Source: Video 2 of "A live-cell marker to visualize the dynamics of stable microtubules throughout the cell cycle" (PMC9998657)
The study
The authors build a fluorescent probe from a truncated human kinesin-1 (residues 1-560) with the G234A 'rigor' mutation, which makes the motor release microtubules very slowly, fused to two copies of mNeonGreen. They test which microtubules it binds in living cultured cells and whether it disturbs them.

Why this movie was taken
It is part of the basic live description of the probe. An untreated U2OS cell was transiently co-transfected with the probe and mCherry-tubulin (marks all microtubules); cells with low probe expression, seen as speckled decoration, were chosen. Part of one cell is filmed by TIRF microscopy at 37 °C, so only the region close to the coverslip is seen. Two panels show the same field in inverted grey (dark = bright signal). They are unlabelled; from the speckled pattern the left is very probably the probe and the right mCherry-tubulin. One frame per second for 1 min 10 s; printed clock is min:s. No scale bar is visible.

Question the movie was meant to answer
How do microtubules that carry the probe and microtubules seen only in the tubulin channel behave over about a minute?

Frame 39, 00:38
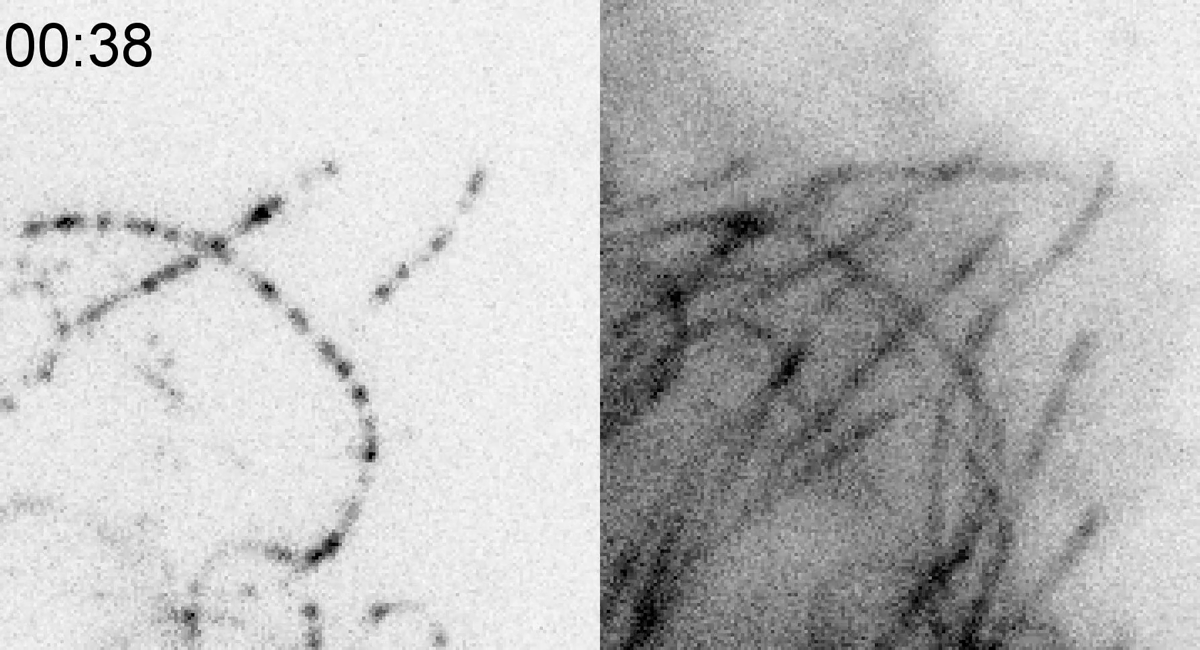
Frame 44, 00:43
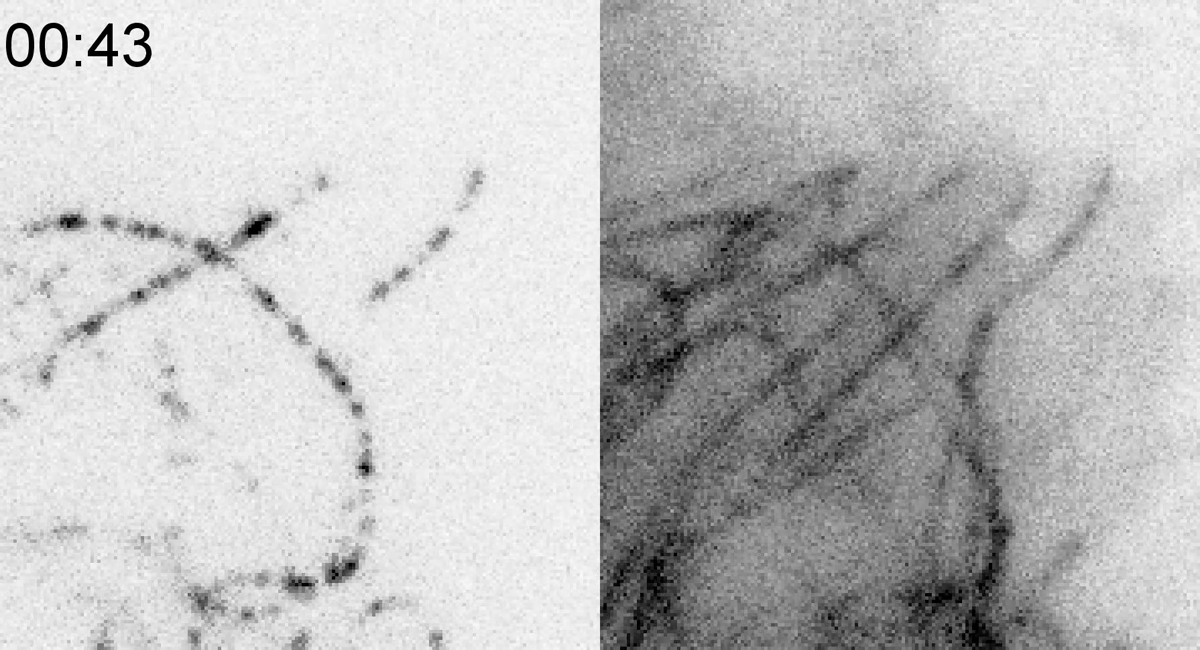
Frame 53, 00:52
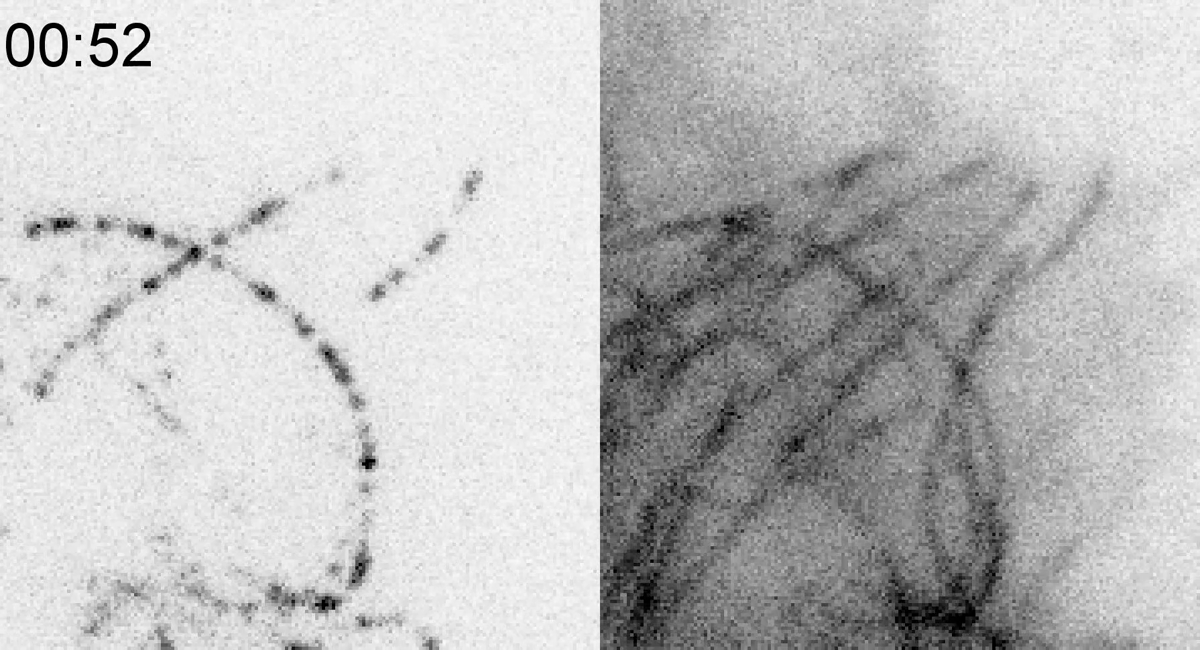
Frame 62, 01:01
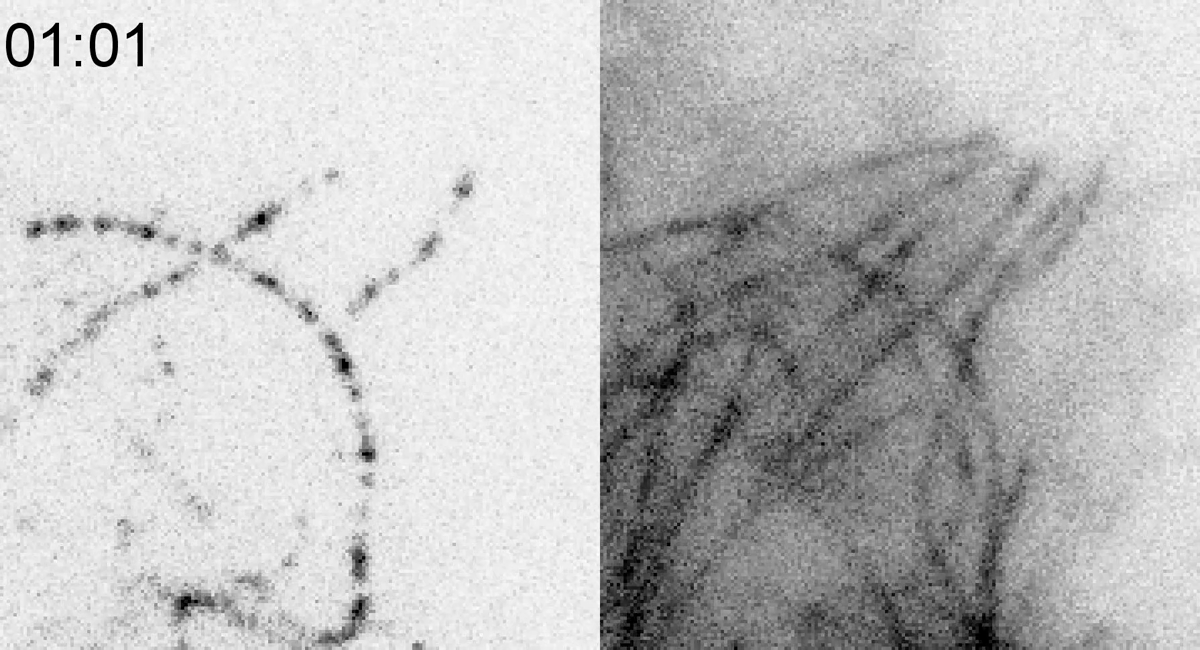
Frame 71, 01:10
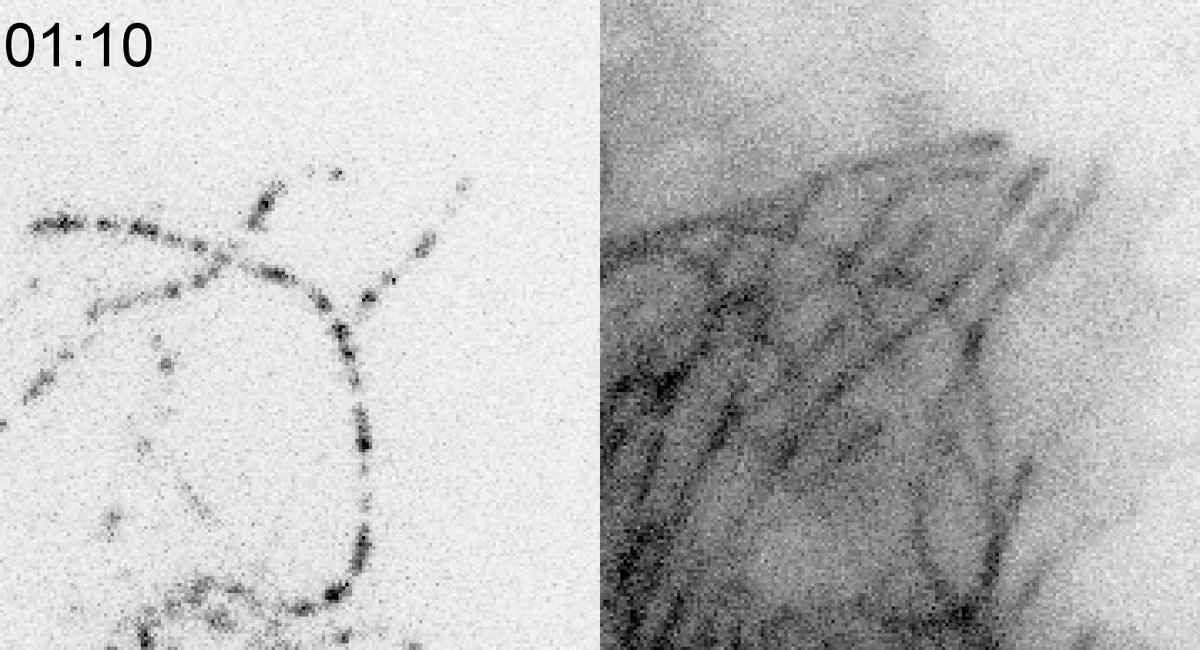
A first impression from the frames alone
The long microtubule forms an angular shoulder where the short decorated microtubule meets it. Seen: from about 00:54 the probe on the short stretch reaches inward nearly to the long microtubule. By 01:06-01:08 the long one is bent into an angle close to that meeting point, and it eases slightly by 01:10. Inference: the crossing may act as a pivot, through a crosslinker, steric contact or a shared attachment, so two marked microtubules become mechanically coupled. Earlier the long one slipped past a different marked microtubule, so any coupling would be local and switchable. A two-headed rigor motor is not expected to crosslink two microtubules efficiently, but this cannot be excluded here.

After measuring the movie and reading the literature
Microtubule bend near a crossing: pushed, not pinned
In one event in one cell, a long stable microtubule bends sharply near the place where a shorter one meets it while part of it slides lengthwise into the bend and through the meeting place and the short one moves little, which looks more like ordinary buckling under a push than a firm link between the two.

This is one event in one cell. Contact in height and the source of force cannot be tested from the movie.

The bend is there. In the last six seconds the long probe-carrying microtubule changes from an arc to a blunt corner beside the inner end of the short one. Turning at that place is 15 +/- 5 degrees over frames 1-65 and 31-38 degrees in frames 67-71, with the sharpest point within about 0.6 um of the meeting point. It is plain by eye, and the tubulin field does not drift.

The probe's speckles mark the lattice. Between a mark on the left arm and one below the shoulder, length along the microtubule stays at 313-316 px, while the straight distance falls from 291 to 273 px and then partly recovers. After a brief dip of the left arm in frame 66, the lower arm advances about 0.37 um, then retreats as the bend eases. That is what lengthwise compression looks like. The same microtubule slides back and forth throughout.

A fixed pivot predicts lattice held at the junction. Instead about 0.3 um of lattice passes it, and the sharpest point moves from one side of the junction to the other. The inner speckle of the short microtubule moves only 2-6 px; an outer one moves 9 px. Nor is the meeting new: the short microtubule's probe-free tubulin reaches the long one from frame 41, with contrast 50 against 5 on a control line, 25 s before the corner.

Some results count the other way. Turning at the junction was already 19-27 degrees in frames 57-65, and the peak was near the junction before the lower arm advanced. The second marked microtubule bends in the same second, which argues for a wider disturbance, but it bends beside its own crossing with the long one. A loose contact that merely sets the site is therefore not excluded. A similar turn, 42 degrees, sat 1.8 um from this junction in frames 1-20, though not free of other filaments.

The paper prints the shoulder in Fig. 3A without comment and describes sliding, curvature induction and deformation elsewhere. By eye, bending accompanies lengthwise movement in 2 of 3 other movies. Transport into transient bends is already described (PMC4790857), and crossings as anchors have been suggested (PMC11697242).

Verdict: a real bend, best read as ordinary buckling (about 65%); a firm link is disfavoured. Only the position beside another marked microtubule is new.

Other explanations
(1) Crosslink or shared attachment acting as a fixed pivot, about 10%. For: coincidence in place. Against: about 0.3 um of the long microtubule passes the meeting place during the bend; the peak shifts from one side of the junction to the other, +14 to -32 px; the inner end of the short microtubule moves at most about 6 px; its tubulin reaches the long one for 25 s (frames 41-65) without a marked corner.
(2) Loose, slippery guide or tether that only sets where the buckle forms, about 18%. For: peak near the junction; both marked crossings bend in the same second; crossings as anchors are proposed in print. Against: no restraint is measurable; the apex points outward, toward the short microtubule, so a steric stop on that side should blunt it (inference). Not excluded.
(3) Drift, splice or tracing error, about 3%. Against: tubulin-panel registration is stable to 0.2 px and the bend is plain by eye.
(4) Out-of-plane tilt giving an apparent angle, about 4%. Against: contour between speckles stays constant. Height itself was not measurable.

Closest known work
Nearest: PMC4790857 (2016; opened, abstract and introduction passages read): in LLC-PK1 cells local bends form by lengthwise, plus-end-directed transport of segments toward stationary, transient pinning points and relax on release; dynein implicated. Same: lengthwise movement of marked lattice into a bend that then eases. Differs: pinning, polarity and motor are not shown here; the site lies beside a second marked microtubule. Left as new: only that position, from one event.
PMC11697242 (2024; opened): fixed mouse fibroblasts; suggests motors, crosslinkers or crossing points with other microtubules as possible anchoring points. Same idea as the first reader's, without live test.
PMC5364406 (2017; opened): kinesin-1-decorated microtubules undulate more, attributed to microtubule-specific force generators and suppressed by F-actin. No junction analysis.
PMC4657045 (not opened; abstract opening only): kinesin-supported microtubules buckle under compression in vitro.
PMC9998657 (source; opened): sliding and deformation of the same class of microtubule.

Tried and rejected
Pointwise curvature was dominated by speckle noise and by the crossing with the second marked microtubule (frames 57, 59) and did not single out the shoulder; it was replaced by turning angles and chord/contour. Tip detection caught the long microtubule in frames 54-55 and failed in 63-64; tip distances were not used as evidence. Template tracking merged some neighbouring speckles, hence the separate profile correlation, whose left-marker matches are poor in many earlier frames and are used only from frame 65. The tubulin test before frame 40 is confounded. A tubulin-only corner in frames 15-30 is not a clean control, because other filaments meet it there. Left-panel phase correlation is not a drift measure, because the filaments move.

